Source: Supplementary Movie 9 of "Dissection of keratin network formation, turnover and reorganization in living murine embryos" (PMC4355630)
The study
The authors made a knock-in mouse in which the keratin 8 gene carries a yellow fluorescent protein tag (Krt8-YFP), so that the tagged protein is made in place of normal keratin 8. They use it to film keratin, an epithelial intermediate filament protein, in living tissues and in pre-implantation embryos.

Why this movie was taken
It is one of two recordings of keratin in embryos whose outer epithelial (trophectoderm) cells divide. A live, untreated Krt8-YFP blastocyst is filmed by confocal microscopy at 37°C; the supplement calls it a mid-blastocyst, the main text an early one. The single panel shows Krt8-YFP only, with inverted contrast: darker means more keratin signal. There is no DNA or membrane marker. The methods describe z-stacks at 1 µm steps covering about half the embryo depth, shown as maximum projections. Images are 5 min apart; the printed clock (h:min) runs from 00:00 to 04:05 h. Scale bar 10 µm.

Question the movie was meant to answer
How is keratin 8 distributed in the cytoplasm and at cell borders before, during and after a cell divides, and does it change?

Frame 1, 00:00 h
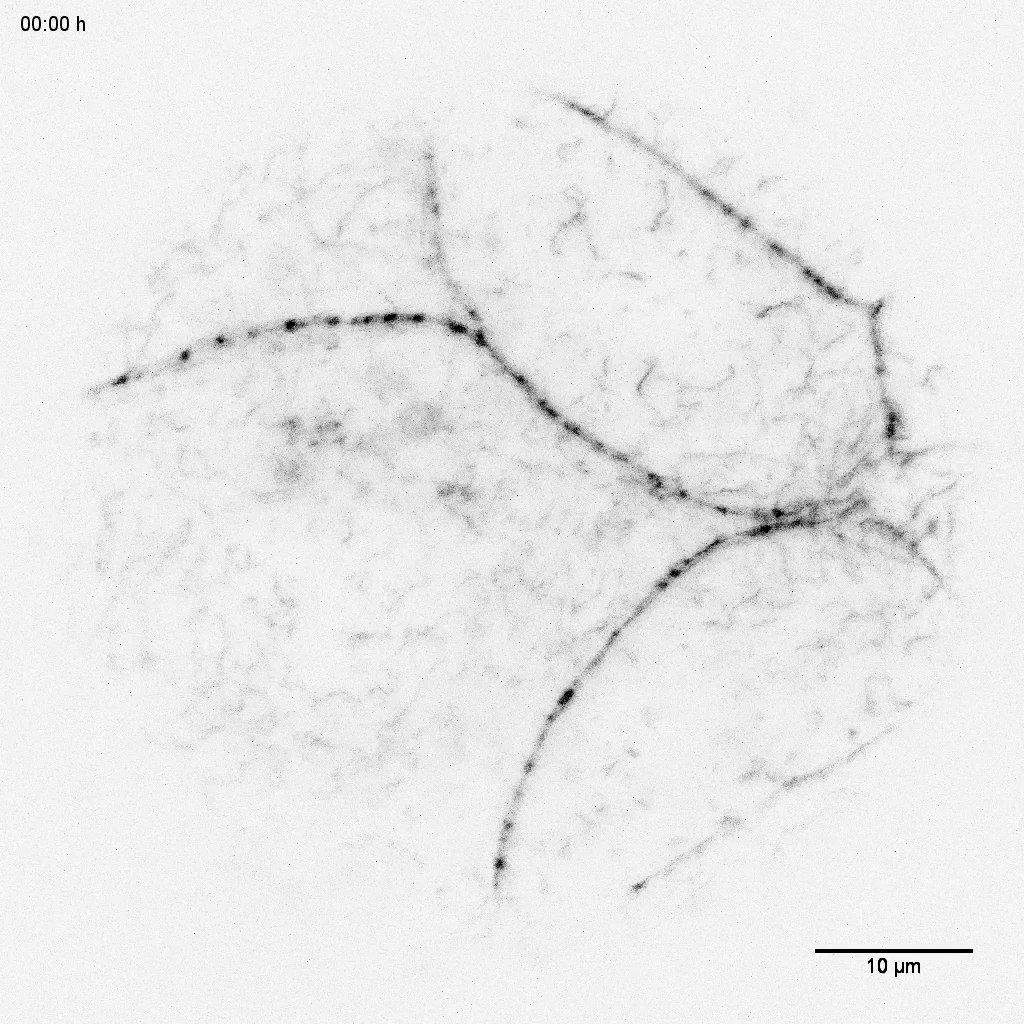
The trophectoderm is the blastocyst's first epithelium: a thin, curved sheet of cells joined by junctions, which seals and encloses the fluid-filled cavity. Its cells are building a keratin skeleton, in which keratin 8, a type II keratin, must pair with a type I partner such as keratin 18 to form filaments. In other epithelia, desmosomes anchor these filaments at cell borders, so that mechanical load is shared between neighbours. A dividing cell must round up and split without leaving the sheet, and in some cell types keratin filaments are partly dismantled in mitosis. The movie asks whether cytoplasmic and border keratin are lost, kept or rearranged here.

At this point the network is still immature. Several large cells meet along borders where Krt8-YFP is concentrated in beads joined by fainter stretches. The beads are probably keratin gathered at desmosomes, although no desmosomal marker confirms this. Inside the cells, keratin forms mostly short, wavy, separate pieces rather than a continuous mesh, but longer filaments fan out beside one convergence of borders, perhaps where network assembly is further along. No cell shows a cleavage furrow, and without a DNA marker I cannot tell whether any has entered mitosis.

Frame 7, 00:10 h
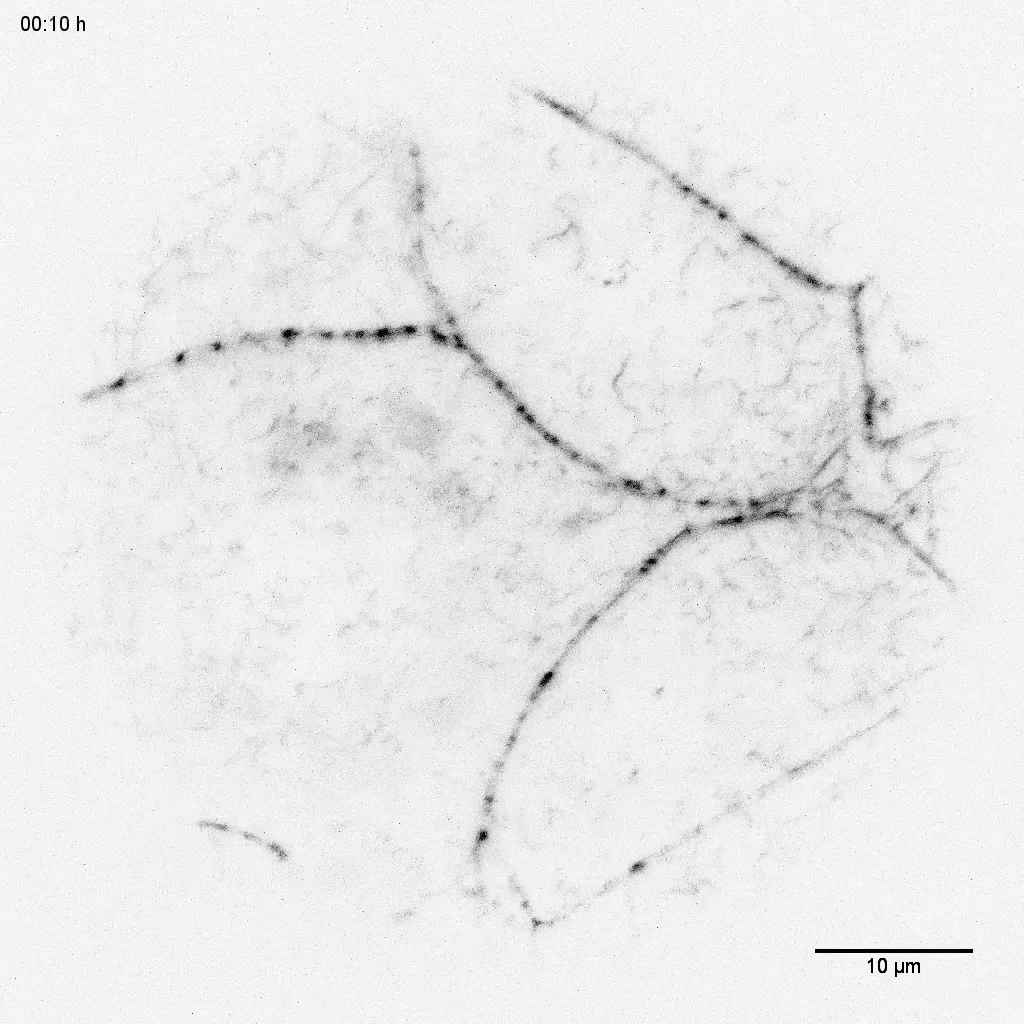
The trophectoderm holds its border keratin in place while the cytoplasmic keratin keeps shifting. Along the borders, the larger Krt8-YFP beads keep their order and approximate spacing over ten minutes, as expected if they are anchored at junctions. Inside the cells, the short wavy pieces bend, move and change from one time point to the next. They are probably carried by cytoplasmic flow or cytoskeletal motion and may also be turning over, but 5-min sampling cannot separate these. Where borders converge, some fanned filaments now look like straighter, more distinct strands, perhaps from bundling or tension.

The largest cell's fine keratin has become fainter and less distinct. This could be early disassembly, but the embryo is also shifting: border segments at its lower edge have come into view, more likely by moving into the imaged depth than by new assembly. No cell has rounded up or furrowed, so this is not yet evidence of mitosis.

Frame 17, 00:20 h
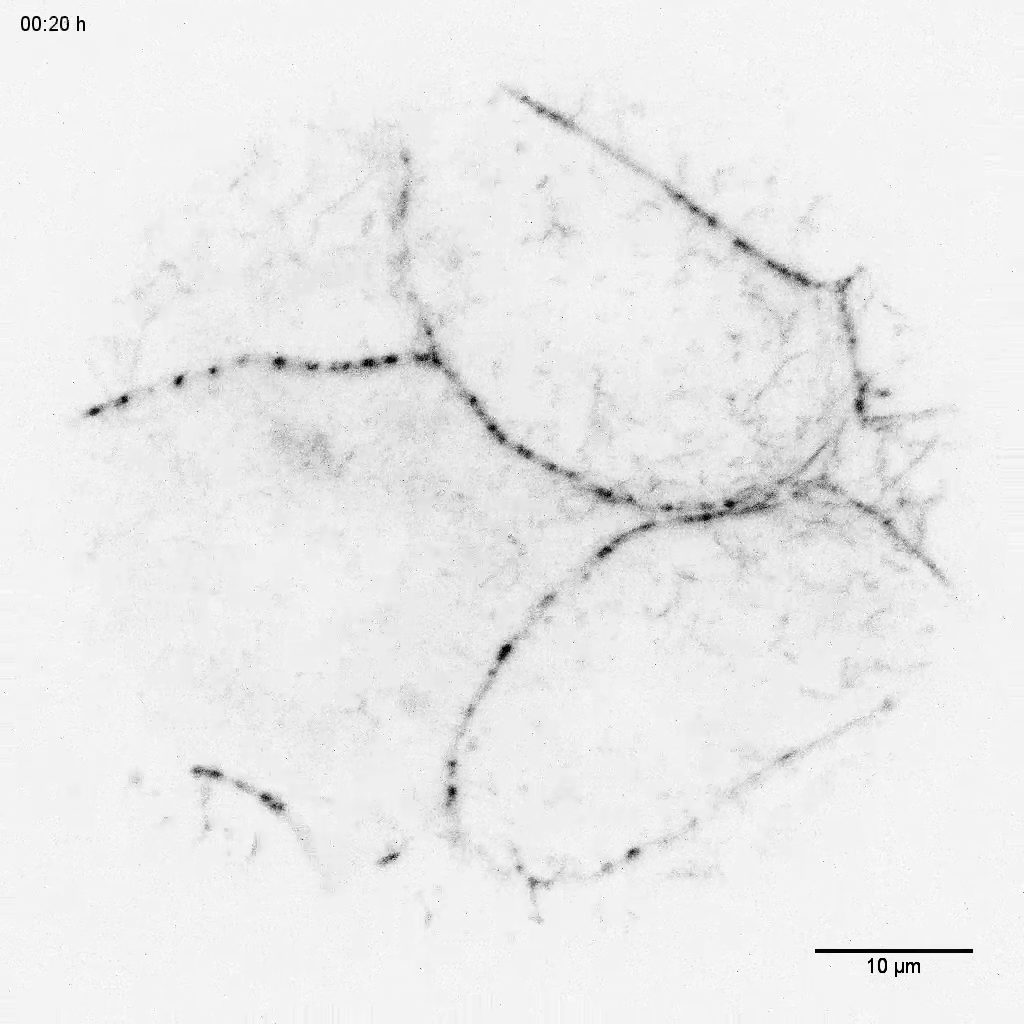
The largest trophectoderm cell is drawing in its outline, the first shape change here that fits mitotic rounding. In ten minutes its upper border moves about 1.7 µm toward its middle and its right-hand border about 3 µm, of which nearly 1 µm is shared by distant borders. Its narrow tip between the two right-hand neighbours thins, and those neighbours spread into the space, so the sheet stays continuous. The lower border rises by over 3 µm, but the lower right neighbour's far corner rises almost as much, so most of that is probably the embryo turning; turning would not push the upper border down. In other epithelia, rounding is driven by a tensing actomyosin cortex; that is a guess here, and without DNA I cannot confirm mitosis.

The border beads travel with the membrane in the same order, so keratin probably stays anchored to junctions under this load. Inside this cell, distinct keratin pieces fall to about half their density at 00:10 h, while a faint Krt8-YFP haze begins to rise and the right-hand neighbours' background does not. That fits filaments breaking up into a diffuse pool better than a change of focus.

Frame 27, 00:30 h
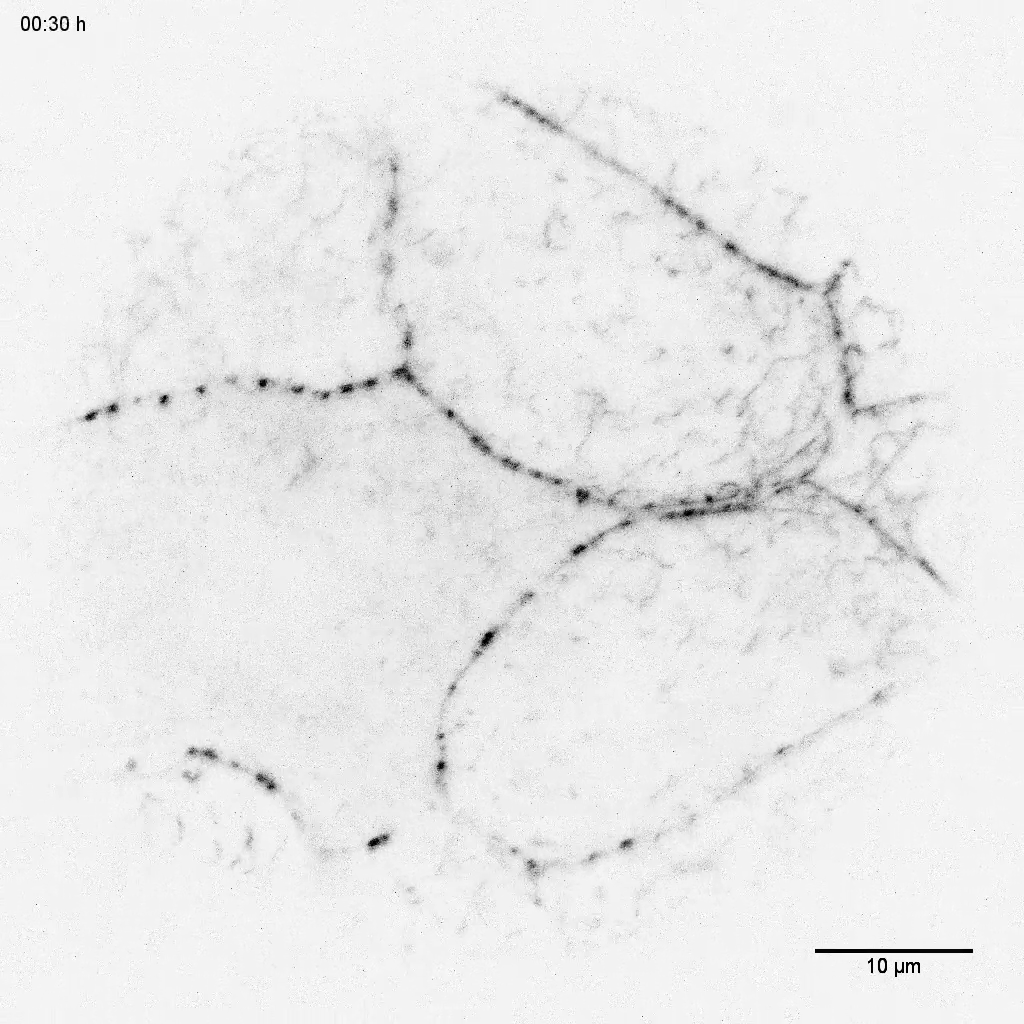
The largest trophectoderm cell keeps rounding but is slowing. Its upper and lower borders close in by just over 1 µm each, about half the earlier pace and mostly in the first five minutes, as if cortical tension were nearing balance with the cell's internal pressure and its neighbours' resistance. Part of the right-hand border's shift is whole-embryo drift, since distant borders move the same way. The beads keep their order, and the upper border now sags inward between its still-attached ends, so anchored keratin holds while the cell contracts. The stretches between the upper border's beads begin to fade.

Inside, the hazy keratin patch under the upper border shrinks to a wisp and almost no distinct pieces remain, while the diffuse Krt8-YFP haze rises by about a third. Neighbours keep their filaments and their background hardly changes, so focus or bleaching cannot explain this. Filaments are probably being broken down into soluble or very small keratin; in mitotic hepatocytes, 14-3-3 proteins bind phosphorylated keratin 18 and trigger its solubilization (PMC5603733). In the upper right neighbour, several curved strands separate near the border convergence, perhaps aligned by stretch. No furrow has formed.

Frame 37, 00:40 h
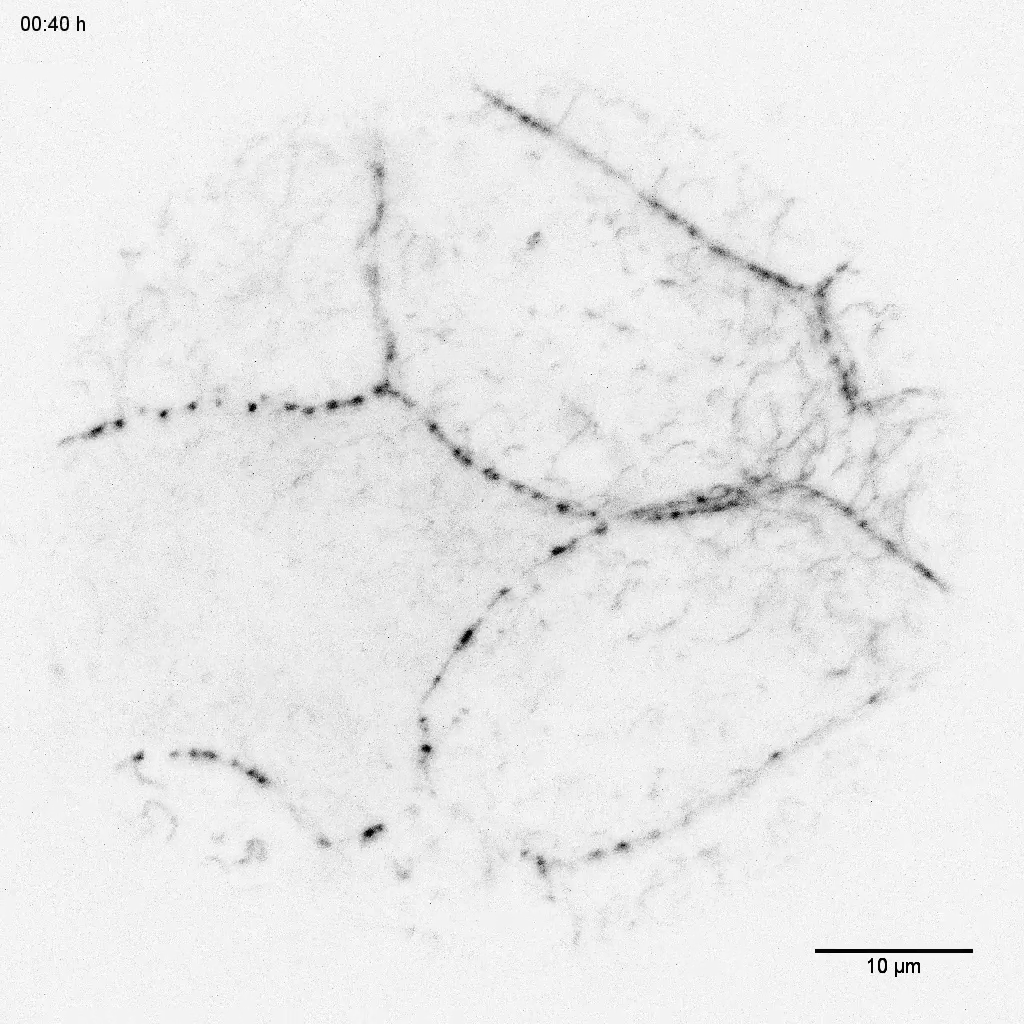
The largest trophectoderm cell keeps contracting, and its border beads are carried inward with it while the keratin linking them fades. Matched beads on its upper and lower borders come about 1.8 µm closer, again mostly in the first five minutes. The embryo also seems to turn slightly, but turning alone would not bring opposite borders together. Beads along the upper border keep their order but sit closer together, and the earlier sag has evened out, so the border itself is shortening or tilting. The beads stay nearly as strong, but the stretches between them on the upper border have lost about a third of their signal since 00:20 h; a distant border loses far less. Anchored keratin therefore seems to be kept while connecting filaments thin out, although tilting of the border could contribute. The cell's pointed tip withdraws, and its two right-hand neighbours stay joined behind it.

Inside, the wisp has faded to faint streaks in a haze that is still rising, so filament loss is extensive. The upper right neighbour keeps its filaments: some now lie compacted along the shared border, while the fanned strands look curlier. There is still no furrow, so mitosis remains likely but unproven.

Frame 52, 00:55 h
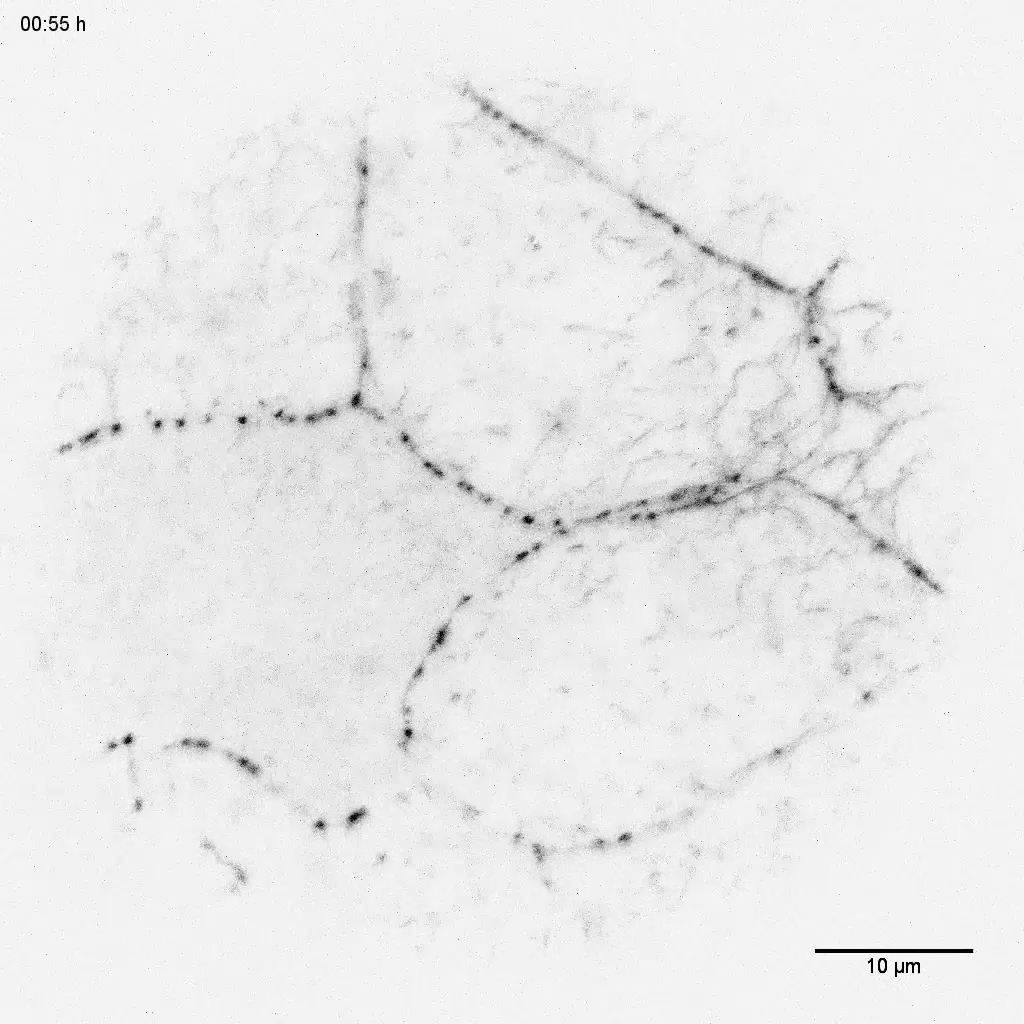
The large trophectoderm cell is still rounding, now slowly and steadily, and its neighbours are taking up the strain through borders that keep their keratin beads. Its upper and lower borders close by another 1.3-1.8 µm in 15 minutes, and its right-hand tip retracts about 2.5 µm, only a minor part of which is embryo drift. As the tip withdraws, the border joining the two right-hand neighbours lengthens behind it, with sparser keratin in the new stretch. The border between the upper neighbours straightens as its lower end is drawn down and left, probably a sign that the contraction pulls through these junctions. On the cell's own upper border, the stretches between beads are now down to about half their 00:20 h signal, so it looks like a row of separate dots.

Inside the cell, Krt8-YFP is almost wholly an even, fine-grained haze, now roughly two and a half times its 00:10 h level and well above the neighbours' background between filaments. A rise as filaments vanish favours a dispersed keratin pool over loss of the protein. Rounding thickens the cell, but a maximum projection does not add up depth, so thickness alone should raise it little. The upper right neighbour keeps long strands and loops near the convergence. There is still no furrow.

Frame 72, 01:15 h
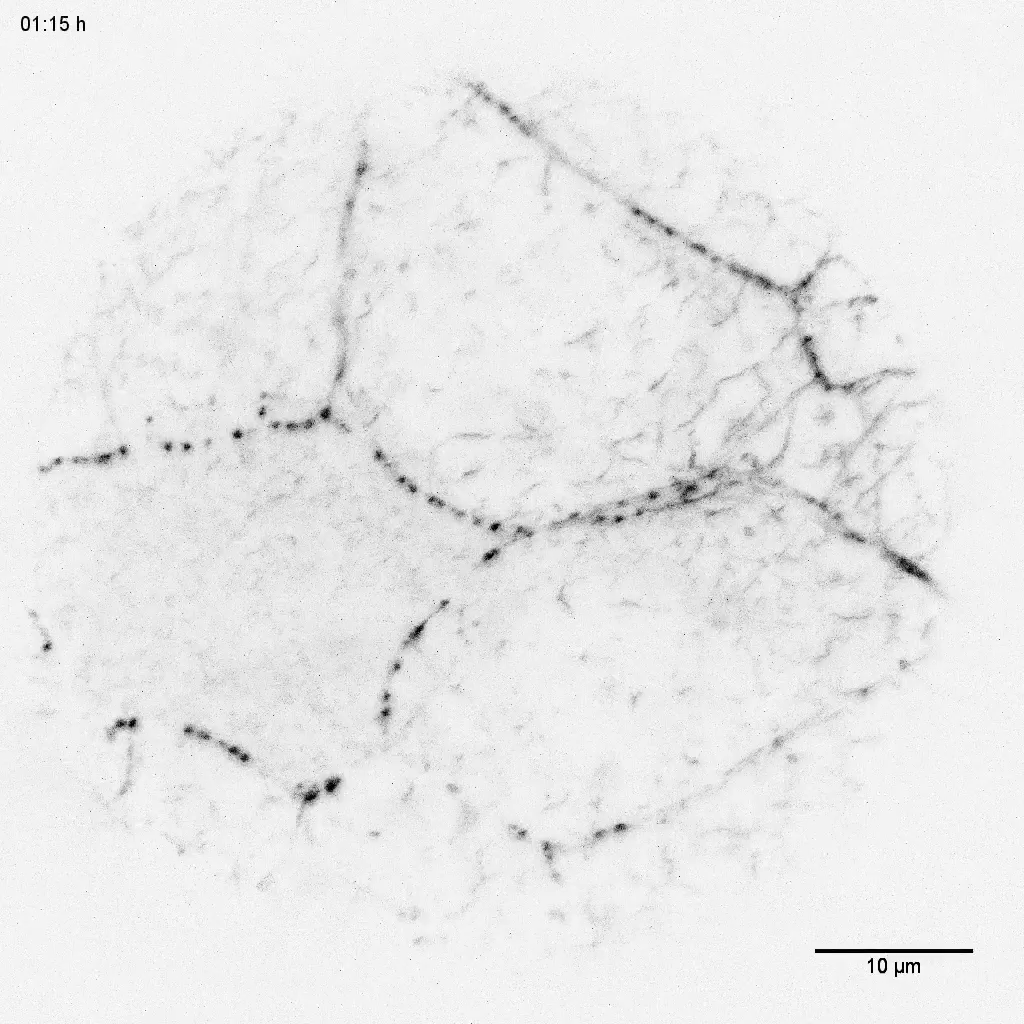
The large trophectoderm cell keeps closing in slowly and then speeds up in the last five minutes. Matched beads midway along its upper and lower borders close by about 1.7 µm in 20 minutes, no faster than before; only its lower junction closes by nearly 3 µm. This fits a cell close to mechanical balance until about 01:10 h, after which a new contraction begins. Beads at its far left now move right while its right-hand border moves left, which drift cannot explain. A beaded segment appears at its left edge, perhaps its left border being drawn into the imaged depth.

The shrinking borders keep their beads. The upper border left of the junction shortens, and its beads crowd together in the same order, while the stretches between beads stay faint. The neighbours spread into the vacated space, and the border between the upper two tilts further as its lower end is pulled along.

Inside the cell, the Krt8-YFP haze reaches its strongest yet, about three times its 00:10 h level and twice the neighbours' background. It has become slightly wispy in the last two time points, which may be early filament reassembly or small remnants coming into focus. The upper right neighbour's strands form more open loops. There is still no furrow.

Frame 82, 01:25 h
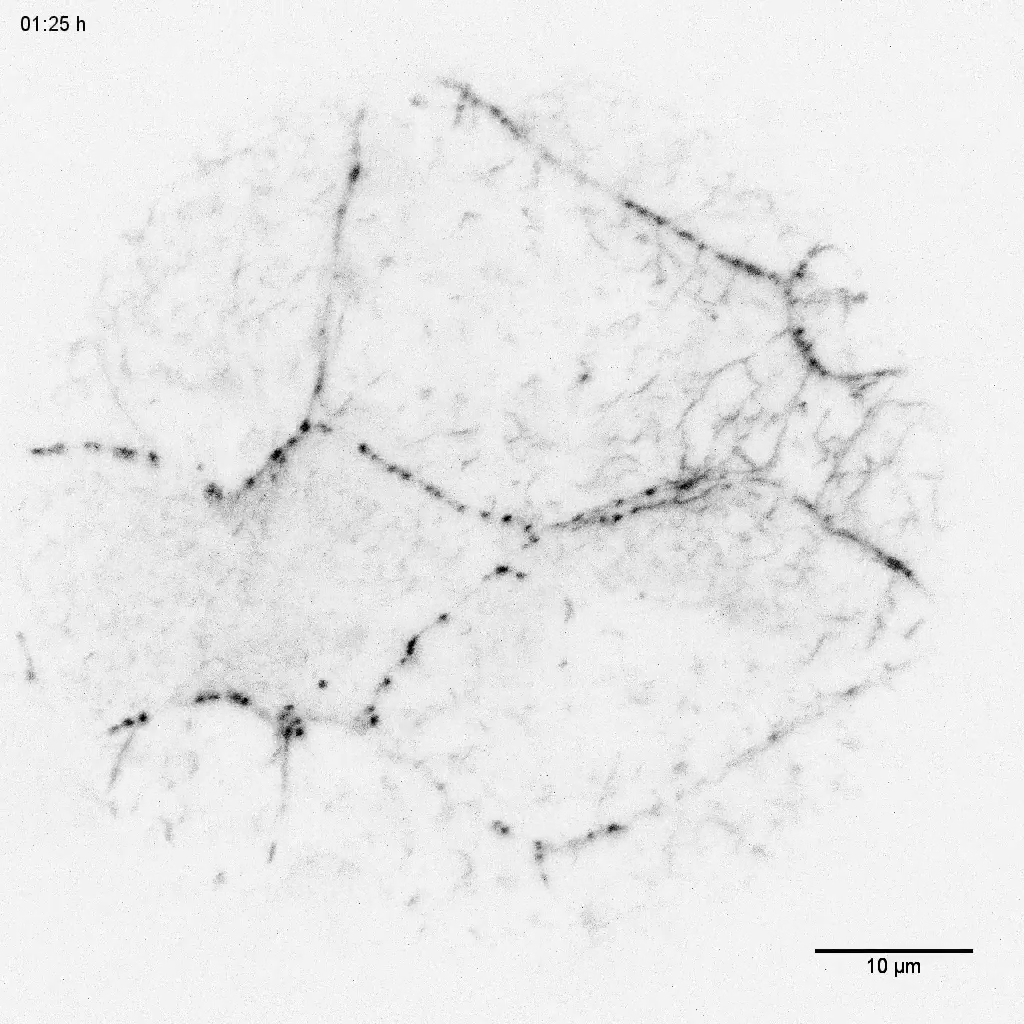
The large trophectoderm cell is now starting to divide: its lower border pulls in first, then within the last five minutes its upper border buckles into a sharp notch left of the junction. Its middle narrows from about 19 to 12-13 µm while its right side and far left hold their positions, so this is a cleavage furrow rather than further rounding. A contractile actomyosin ring probably drives it, as in other animal cells, and the late speed-up I noted at 01:15 may have been its start.

The furrowing borders keep their Krt8-YFP beads. Beads beside the junction crowd together and the lower junction's cluster is drawn in, so neighbours are probably pulled inward through intact attachments. One bead now lies inside the lower border, perhaps at another depth.

The haze now changes differently in two places. It becomes denser and finely streaked under the notch, where keratin may be gathering or reassembling, or folded membrane may add signal in projection. Away from the furrow, in the right half, it begins to fall for the first time, by about a seventh, as fine short pieces become more frequent there. The neighbours keep their filaments.

